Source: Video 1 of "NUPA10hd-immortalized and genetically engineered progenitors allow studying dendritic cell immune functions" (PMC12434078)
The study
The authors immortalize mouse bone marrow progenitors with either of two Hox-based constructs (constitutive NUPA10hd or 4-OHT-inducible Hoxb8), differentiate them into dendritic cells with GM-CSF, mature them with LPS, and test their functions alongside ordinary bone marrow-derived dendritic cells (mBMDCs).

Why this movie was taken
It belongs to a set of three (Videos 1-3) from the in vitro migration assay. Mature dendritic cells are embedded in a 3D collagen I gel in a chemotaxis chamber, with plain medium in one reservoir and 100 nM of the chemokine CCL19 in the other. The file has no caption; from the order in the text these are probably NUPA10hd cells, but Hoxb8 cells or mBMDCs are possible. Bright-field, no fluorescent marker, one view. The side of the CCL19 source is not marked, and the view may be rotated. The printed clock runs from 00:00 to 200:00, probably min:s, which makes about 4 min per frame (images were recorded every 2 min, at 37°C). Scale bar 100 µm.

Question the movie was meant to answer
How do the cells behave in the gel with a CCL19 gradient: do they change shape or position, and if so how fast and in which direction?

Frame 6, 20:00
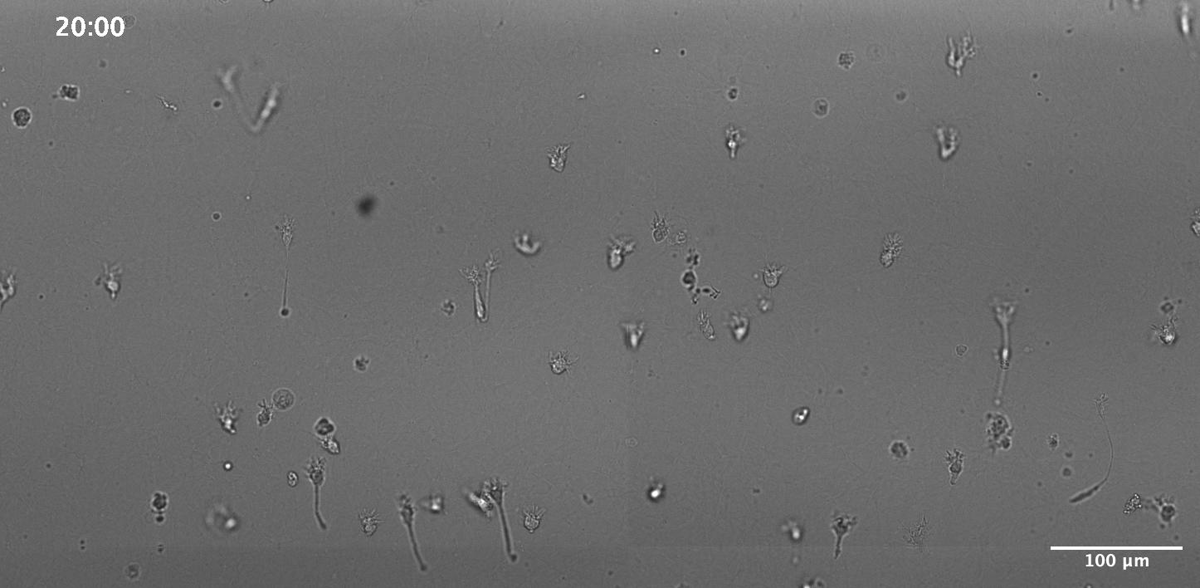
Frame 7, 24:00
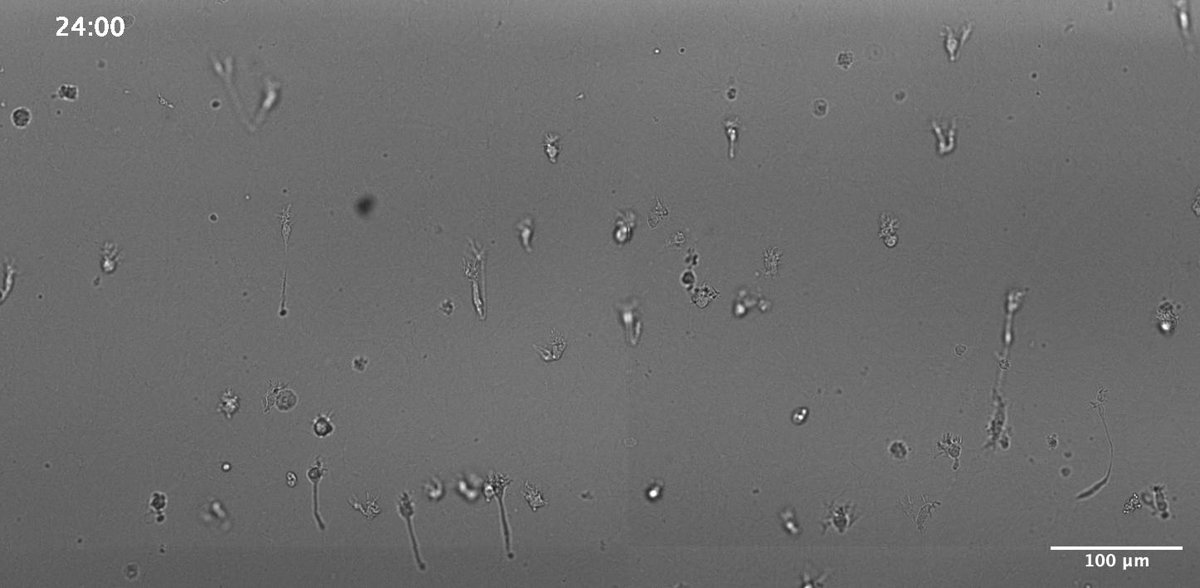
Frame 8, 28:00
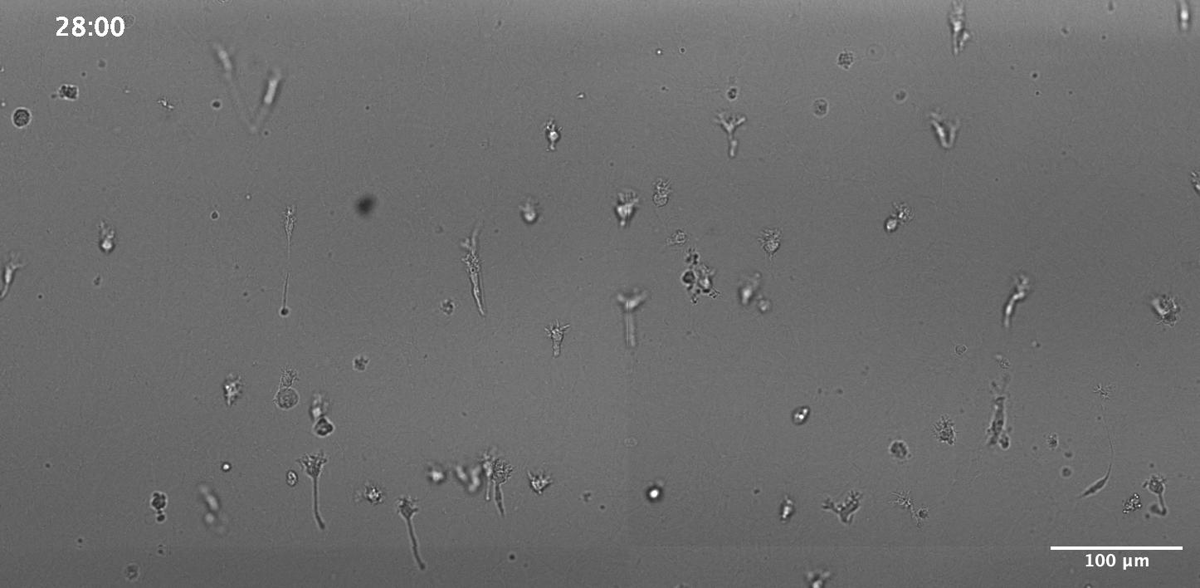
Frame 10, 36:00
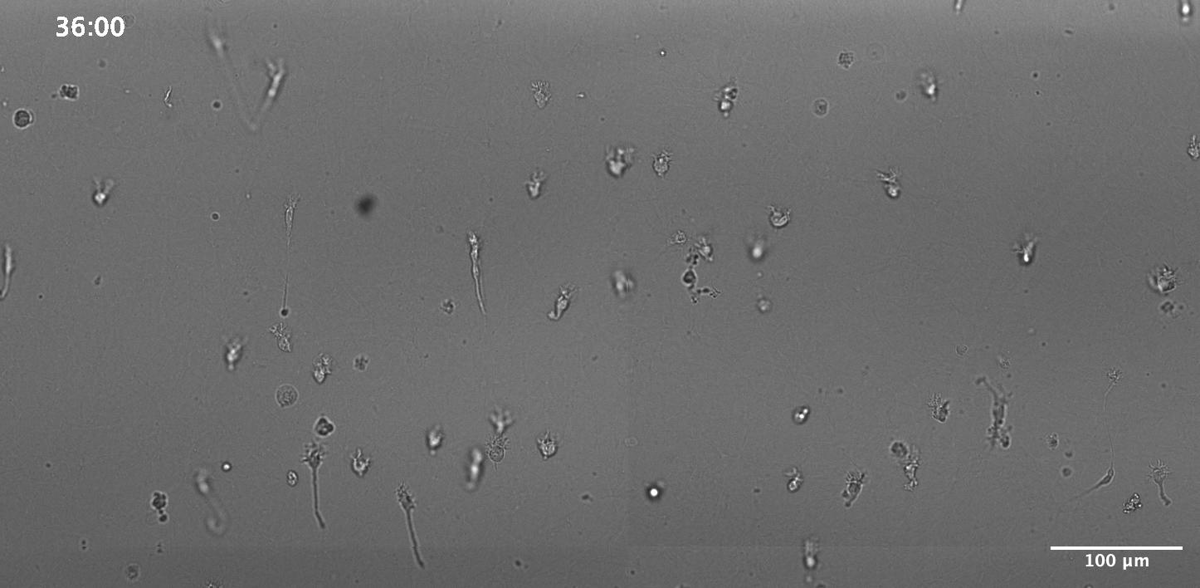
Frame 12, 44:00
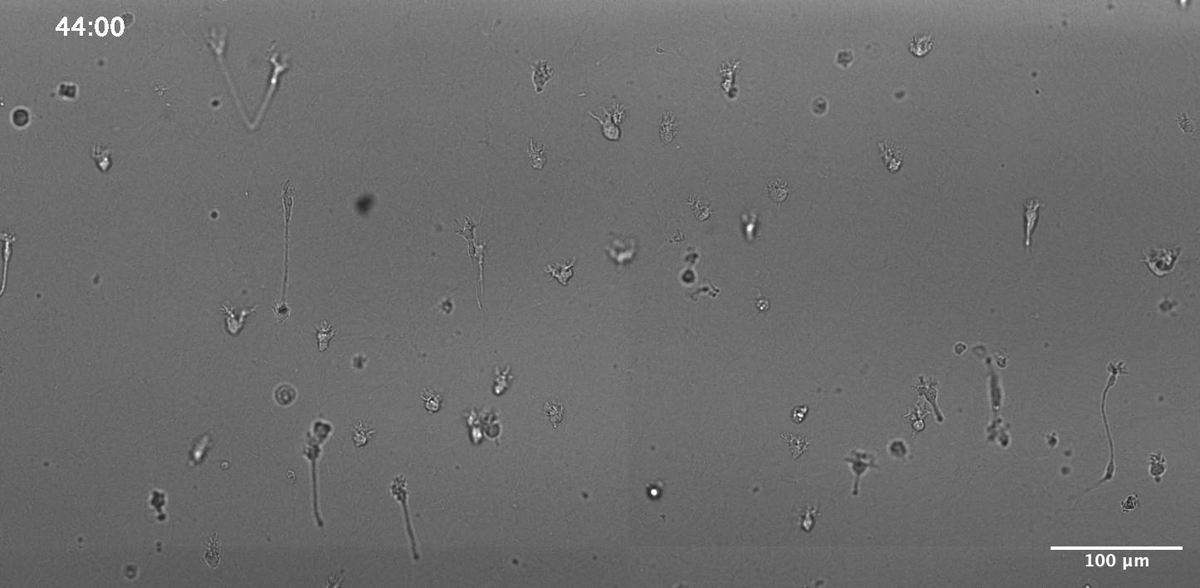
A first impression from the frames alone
A hollow-looking hairpin remnant remains where the forked cell's base had been. Frames: at 20:00-40:00 two arms run side by side to one closed base. The strand dims to a faint line around 60:00-84:00, after the leading part has gone. From about 108:00 to 200:00 two parallel lines joined at the bottom, roughly 50 µm long, stand at almost the same place, under the broken star. Their base lies within a few µm of the earlier base. Inference: these may be membrane sheaths or retraction tubes of one cell hooked round a fibre, or a channel left in the collagen. This favours one cell over two. The reappearance of a double outline after dimming is unexplained. The tube may have swollen as the star died, or collagen may have kept the imprint.

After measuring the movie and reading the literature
Stranded cell piece keeps a thickening hairpin strand
In one of five forked or hooked dendritic cells followed, a U-shaped strand faded after the main cell left and then slowly strengthened over two hours along both former arms, joined at nearly the same base; its cause is untested.

What cannot be tested comes first: without a membrane dye, nuclear label, collagen reflection or z-stack, neither the material of the hairpin nor the cause of its return can be shown. It is one event, 1 of 5 forked or hooked cells followed; the other four (one in this movie, three in Videos 2-3) left no hairpin. Those four are weak controls, since none kept a stranded fragment at the site.

The event itself is real. A single dendritic cell enters from below and splits into two arms round a closed base (frames 1-6). The left arm holds the bulky body; the right arm is thin with its own ruffled tip. By frame 15 the left part has climbed away and a small spiky body remains above the right arm.

For about half an hour the left line is at control level and the right one is faint. Then the right line, and later the left, rise unevenly above controls: by frame 51 they reach 11.2 and 9.6 grey levels against 0.7. The left falls back at frames 32-33 and 45, and the right declines after frame 44. The late arms lie within about 3 px of the earlier ones and the base within 1.5-3 µm of that at frames 5-7, although the visible tail tip in between was 5-7 µm higher. 'Hollow' does not hold: the profile fits two thin strands joined below.

Focus jitters. Frames with equal texture match to frame 44 still differ about fourfold, but one matched pair shows little change in the right arm, and the index also decays with time. A local depth shift stays possible. A collagen imprint is disfavoured because the signal grows; a strand elsewhere in this movie persists and beads after its cell has gone.

The best reading is a cell that lost one arm as a fragment, with thin membrane strands along both arms that later became more visible. The fragment loses its spikes by eye and its centre shifts towards the base, but its area shows no net change, and no ordered front appears along either arm. Refilling, relaxation and fresh growth are therefore all unproven.

The source paper discusses only protrusion, retraction, speed and direction; its legends suggest this movie may show mBMDCs. Breakage of dendritic cells by competing protrusions is known, mainly when microtubules or Lfc are disturbed, and membrane tubes are known to swell. What is left is one well-localised remnant that fades and returns. A membrane dye with a nuclear label and collagen reflection, imaged in z, would decide.

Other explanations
(a) Focus or depth change as sole cause: about 12%. Focus jitters (left arm 9.4, 6.0, 3.9, 7.1 over frames 43-46). At equal texture match to frame 44, frame 21 (r 0.39) gives left 1.6, right 3.3 and frame 40 (r 0.39) gives 6.8 and 12.8. Frame 32 (0.49) against frame 47 (0.51): left 1.7 to 8.1, but right only 10.2 to 12.6. Texture SD shows no trend (2.2-2.8). The index is imperfect: match also decays with time lag (0.54 to 0.32), and a local z shift of the strand is not tested.
(b) Imprint or channel in collagen: about 13%. It should be clearest at once and relax; this strengthens. Other forks left no such line, but those are weak controls.
(c) New process from the fragment, down the right arm and up the left track: about 15%. The right arm leads, but half-rise frames from top to base are 29, 38, 37, 37, 38, 28 (left) and 30, 26, 27, 35, 29, 28 (right); low power, not excluded.
(d) Two cells rather than one: about 15%. No nuclear label; 4-min frames could hide a second cell.
(e) Material left by later cells: about 5%. Cells cross nearby at frames 16-22; none seen tracing the U.
Rivals (d) and the main reading can overlap, so the figures need not sum to 100%.

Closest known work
Nearest: PMC7265309 (Kopf et al. 2020), opened by passages. Same: DCs in collagen with CCL19, competing protrusions, entanglement, rupture into pieces. Differs: rupture is described for nocodazole-treated or Lfc-deficient cells (in the path-choice movies 'only observed in drug-treated cells'); the passages read describe no strand that reappears.
PMC9950420 (Dharan et al. 2023), opened by passages. Same: membrane tubes left by cells can swell later. Differs: local beads on retraction fibres and pulled tubes, not a whole-length hairpin in collagen.
Openings only: PMC7617726 and PMC12887596, membrane trails and migrasomes; PMC12307229, leukocytes pushing to dilate a path.
Left as new: one example of a faded two-armed remnant that becomes visible again in a culture with no stated drug.

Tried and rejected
Stage drift: under 2 px. Noise: control lines 0.5-1.2 against strands of about 10-13 late. Ordered growth or refilling front: none found in either arm, low power. Shrinking of the fragment as a source of material: no net area change. General trail of forked cells: not seen in 4 others. Single tube with two walls: profile shows two lines. Automatic base-end threshold failed at low contrast; the crossbar profile replaced it, but locks onto the cell body in frames 5-7 and misfires in frames 32-34. A long strand at x about 283 is reoccupied by passing cells and is not informative.

